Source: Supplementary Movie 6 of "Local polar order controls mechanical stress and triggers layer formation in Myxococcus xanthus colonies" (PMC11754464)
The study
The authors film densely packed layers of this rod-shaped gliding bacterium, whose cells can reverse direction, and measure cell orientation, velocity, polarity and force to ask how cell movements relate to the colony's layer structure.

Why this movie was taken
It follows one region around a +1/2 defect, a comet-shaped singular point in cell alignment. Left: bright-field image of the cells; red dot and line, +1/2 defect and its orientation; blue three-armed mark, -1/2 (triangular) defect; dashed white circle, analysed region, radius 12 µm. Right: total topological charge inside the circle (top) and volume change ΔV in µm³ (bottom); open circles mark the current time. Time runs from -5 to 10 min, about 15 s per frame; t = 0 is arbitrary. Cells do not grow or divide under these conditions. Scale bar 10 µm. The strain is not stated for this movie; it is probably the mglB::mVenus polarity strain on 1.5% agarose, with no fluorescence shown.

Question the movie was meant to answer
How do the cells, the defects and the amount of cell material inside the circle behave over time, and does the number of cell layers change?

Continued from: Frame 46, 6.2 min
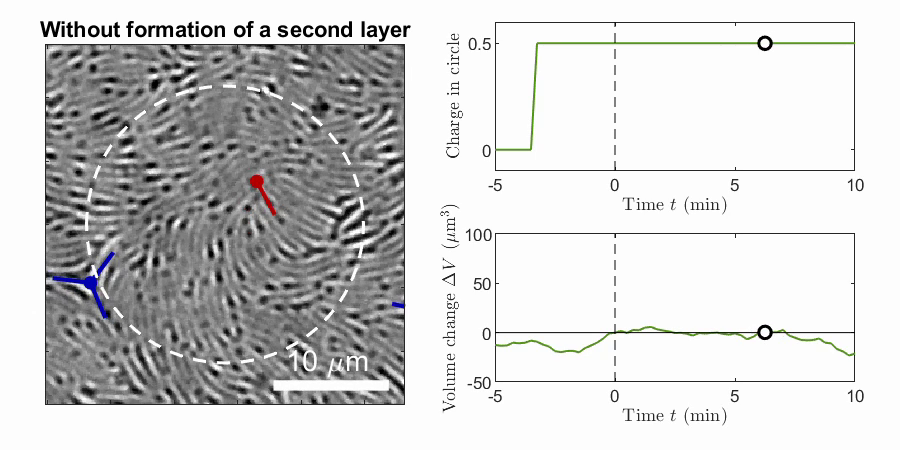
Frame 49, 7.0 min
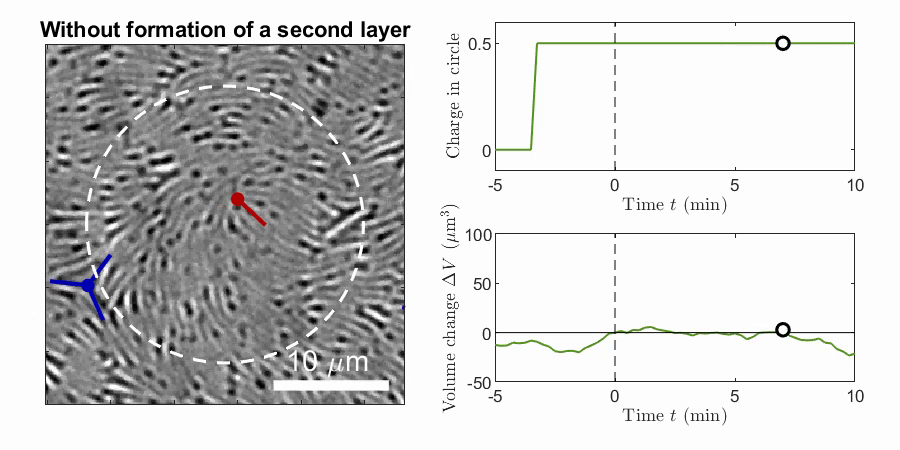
The sheet interrupts its headward run by shifting the comet pattern sideways, toward the -1/2 defect, while gaining only a few cells at the end. The +1/2 core jumps about 1.9 µm in the first 15 s, sideways and partly tailward, then nearly pauses before moving about 0.6 µm mostly headward. That first step, over 7 µm/min, outpaces typical reported Myxococcus gliding, about 2 µm/min [PMC10803039], and the texture of rods around the core does not follow it. Rods beside the core therefore probably realigned and re-sited the defect rather than travelling with it. Its axis swings about 20° and then back past its start, as expected if the two flanks bend unevenly.

The -1/2 defect only jitters, about 1 µm outside the circle, so net charge stays at +1/2. The pair closes by about 2 µm, to roughly 15 µm, almost entirely through the +1/2's motion. Elastic attraction between opposite charges could contribute, but their earlier separation shows that it does not dominate.

Cell volume stays flat, then rises about 2 µm³ at the end, so the core's jump brought no immediate inflow. The oblique rods at the opposite edge persist as a small misfit among their neighbours, without spreading into a hole or overlying patch.

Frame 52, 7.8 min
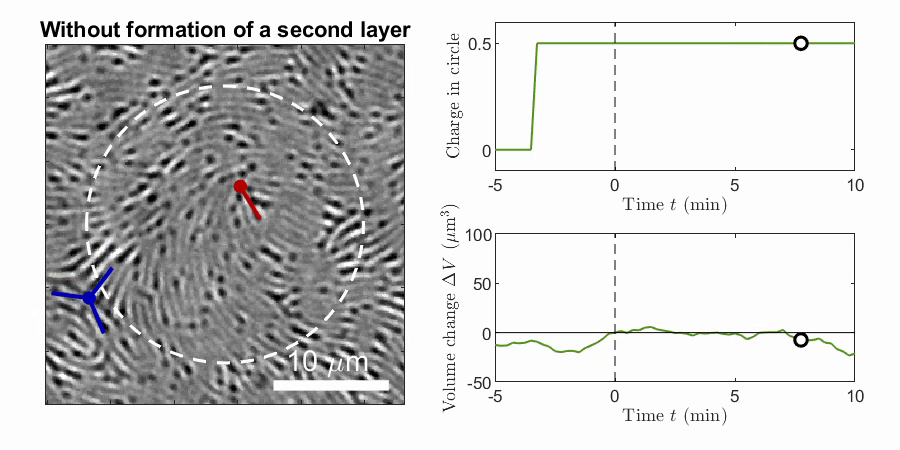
The sheet turns its comet pattern headward again while losing more cells than it had just gained. Cell volume falls by about 9 µm³, perhaps six or seven cells' worth, with about half lost in the first 15 s, so the small gain at 7.0 min did not build up. The core's headward advance again coincides with net outflow, probably because gliding and reversals at the circle's edge matter more than the core's motion.

The +1/2 core moves about 1.2 µm overall, advancing headward for 30 s while its axis turns about 15°, then slipping sideways with the axis steady. The -1/2 defect edges inward, then drops back about 0.8 µm in the last step to roughly 1.4 µm outside the circle, leaving net charge at +1/2. The pair reopens by over 1 µm, so its recent approach was not a steady pull toward annihilation.

Just outside the circle, next to the -1/2 defect, rods now bend into tight hairpin arcs, while stronger strips appear beside it inside. At the opposite edge the oblique rods curve as they come back toward their neighbours' direction. Both sites probably show local misfit, with uneven packing or height. The remaining rods still fill the circle, with no open hole or overlying patch.

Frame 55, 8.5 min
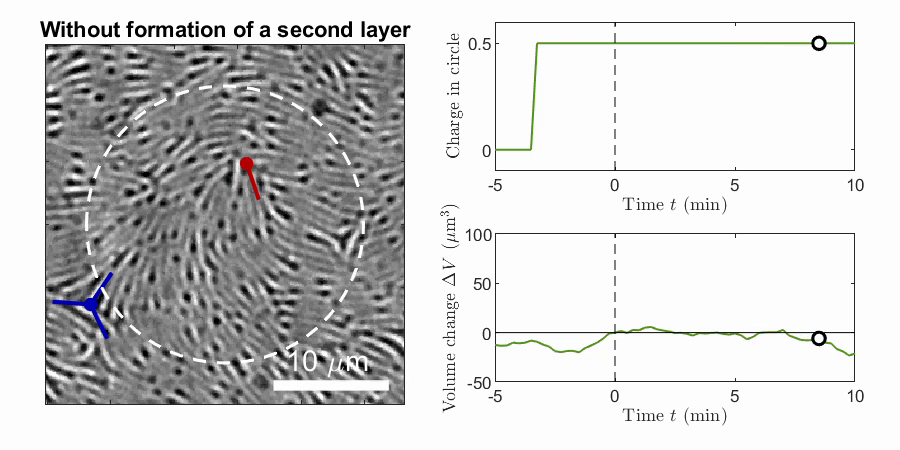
The sheet holds its cell content almost constant while its comet pattern makes another clear headward advance. The +1/2 core moves about 2 µm, roughly 1 µm headward and partly sideways in the first 15 s, then briefly sideways, then headward again. Its axis swings by 20 to 30° at each step, alternating in direction and ending about 14° from its start, but the pattern 4 to 5 µm out swings by 10° or less, so the flips involve only rods next to the core. The headward bursts fit extensile stress, though the texture of rods around the core shows no matching headward drift, so jumps in where alignment fails probably exaggerate the speed.

The -1/2 defect creeps only about 0.6 µm along the outside of the circle, leaving net charge at +1/2. The pair therefore separates by about 2 µm, mostly through the +1/2's motion, undoing the approach seen at 7.0 min.

Cell volume changes by only 1 to 2 µm³, so the earlier outflow has paused without a refill. At the edge opposite the -1/2 defect, the oblique rods and their neighbours part in a Y, leaving a dark gap less than about 1 µm wide. It is a local misfit that could pass for a tiny hole, but it does not grow, and no overlying patch appears.

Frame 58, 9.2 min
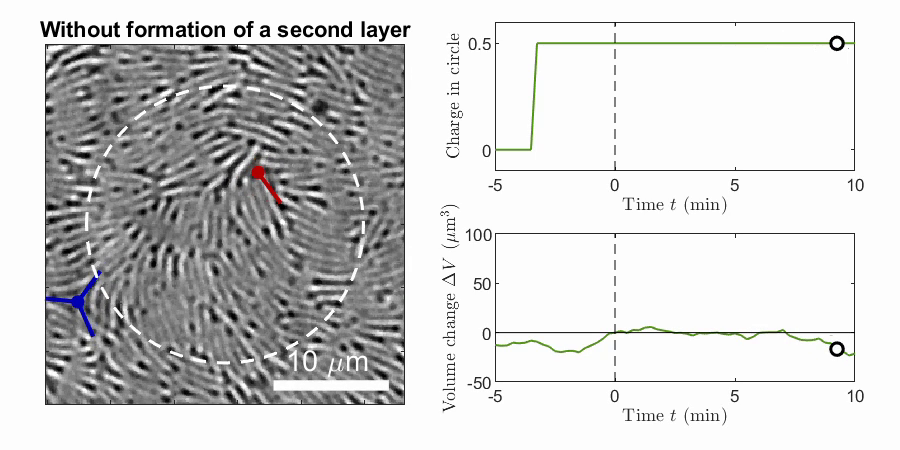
The sheet resumes losing cells while its comet pattern turns tailward again. Cell volume falls by about 10 µm³, perhaps seven cells' worth, in early and late steps with a near pause between. The outflow therefore only paused at 8.5 min, and the deficit, about 16 µm³, approaches the earlier low. Both lows occur with net charge at +1/2, so a +1/2 defect can persist while material drains away. More rods glide out than in, perhaps after reversals, though polarity is not shown.

The +1/2 core inches headward, then slips sideways and tailward, for a net shift of about 1.3 µm. Its axis turns about 17°, mostly in the last 15 s, as long curved rods sharpen along the flank facing the -1/2 defect. Those rods are probably bending and sliding into new alignment, with focus contributing.

The -1/2 defect moves about 1 µm outward, mostly early, and the pair separates by about 1 µm. At the opposite edge the Y-shaped gap shrinks and the oblique rods swing into line with the edge, so the misfit heals even as the circle loses cells. Rods cover the circle, with no overlying patch, so looser packing probably absorbs the loss.

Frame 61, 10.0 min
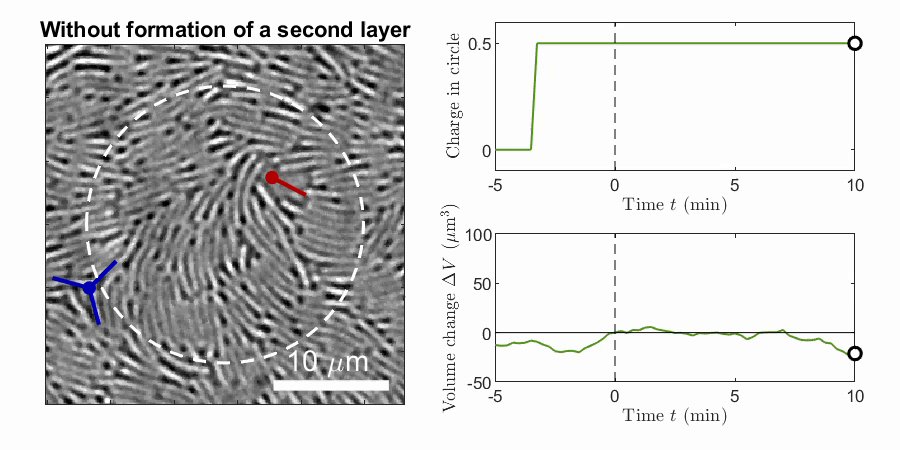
The sheet's outflow slows and bottoms out, leaving the circle with slightly less material than at any earlier moment. Volume falls another 6 µm³ or so to about −22 µm³ by 9.8 min, then recovers 1 to 2 µm³, so cell flows across the edge are again near balance.

The +1/2 core barely moves until the last 15 s, then jumps about 1.2 µm tailward and sideways as its axis turns by about 25°; 5 µm away the pattern turns less than 10°. Rods beside the core now form long, smooth arcs, so they probably bent and slid into a new alignment, with focus contributing. The −1/2 defect moves about 1.5 µm, mostly early, to roughly 1 µm outside the circle, leaving net charge at +1/2.

Across the movie, material ranges only from about +6 to −22 µm³, a swing of roughly an eighth of the estimated layer volume. No lasting hole and no overlying patch appears, so this region stays a single layer, and a persistent +1/2 defect alone is not enough to build a second one. Reversals or imbalanced gliding may limit accumulation, but polarity is not shown.

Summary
Gliding *Myxococcus* rods pack side by side as an active nematic sheet. Because they do not grow or divide, only traffic across the circle's edge changes its content. One +1/2 defect persists inside from -5 to 10 min. Net charge rises from 0 to +1/2 between -3.5 and -3.2 min only because the -1/2 defect slips out. Cells then drain until about -1.5 min (ΔV near -20 µm³), refill to about +6 µm³ at 1.5 min, stay near zero until about 7 min, and drain to about -22 µm³ at 9.8 min. The comet advances before t = 0, turns about 75° at its core by 0.5 min with the surroundings following over the next two minutes, retreats tailward until about 3 min, and mostly advances again from 4.8 to 8.5 min before slipping back. Its distance from the -1/2 defect grows unevenly from about 11 to 18.5 µm. The texture of rods drifts at about 1 µm/min, while single core steps reach 7 µm/min, so the pattern moves largely by realignment, without a fixed group of cells. Probably, shifting reversals and gliding directions set the small imbalances in traffic.

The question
The layer number does not visibly change. Rods fill the circle throughout, with no overlying patch and no lasting hole; a few oblique rods and a gap under about 1 µm appear at one edge from about 5.8 to 9 min, then heal. The movie's own title says no second layer forms. Volume swings by about 28 µm³, roughly an eighth of my estimated layer volume, and ends about 9 µm³ below its start. It falls and rises while charge stays at +1/2 (compare -1.0, 3.2 and 10.0 min). In the study's companion movie (Supplementary Movie 5), also around a +1/2 defect, a coarse, high-contrast patch spreads within about a minute and ΔV climbs to nearly +80 µm³ in 8 min; nothing similar happens here. The movie therefore clearly shows that a +1/2 defect can persist for 15 min without a second layer. It answers why only partly: polarity, forces and individual cell velocities are not shown, and this is one region.

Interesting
First, the +1/2 core retreats roughly 4 µm tailward between 0.5 and 3.2 min, opposite to a simple extensile defect. Rods around it drift the same way, by nearly 3 µm, far more than rods elsewhere, so a local flow carries much of the retreat. I am confident of the retreat and fairly confident of this flow, but not its cause; opposing streams average out in it. Tracking sparsely labelled cells with traction forces would separate cell flow from pattern motion.

Second, cell content drifts for minutes independently of charge, and core advance accompanies both gain and loss. Partly synchronised reversals could drive this; that is a guess, since ordinary number fluctuations could suffice. MglB imaging of net polarity at the edge, compared with non-reversing *frz* mutants, would test it.

Third, rods switch between short, dotted profiles and long, sharp arcs, more than once rather than in one steady trend (dotted at -5.0 and around 7 min, sharper around -3 and at 10.0 min), with patches of contrast moving through the fan. Focus drift is likely, but small tilts or height differences could show how the layer absorbs crowding. My confidence is low. Z-stacks of membrane-labelled cells or height mapping would decide.

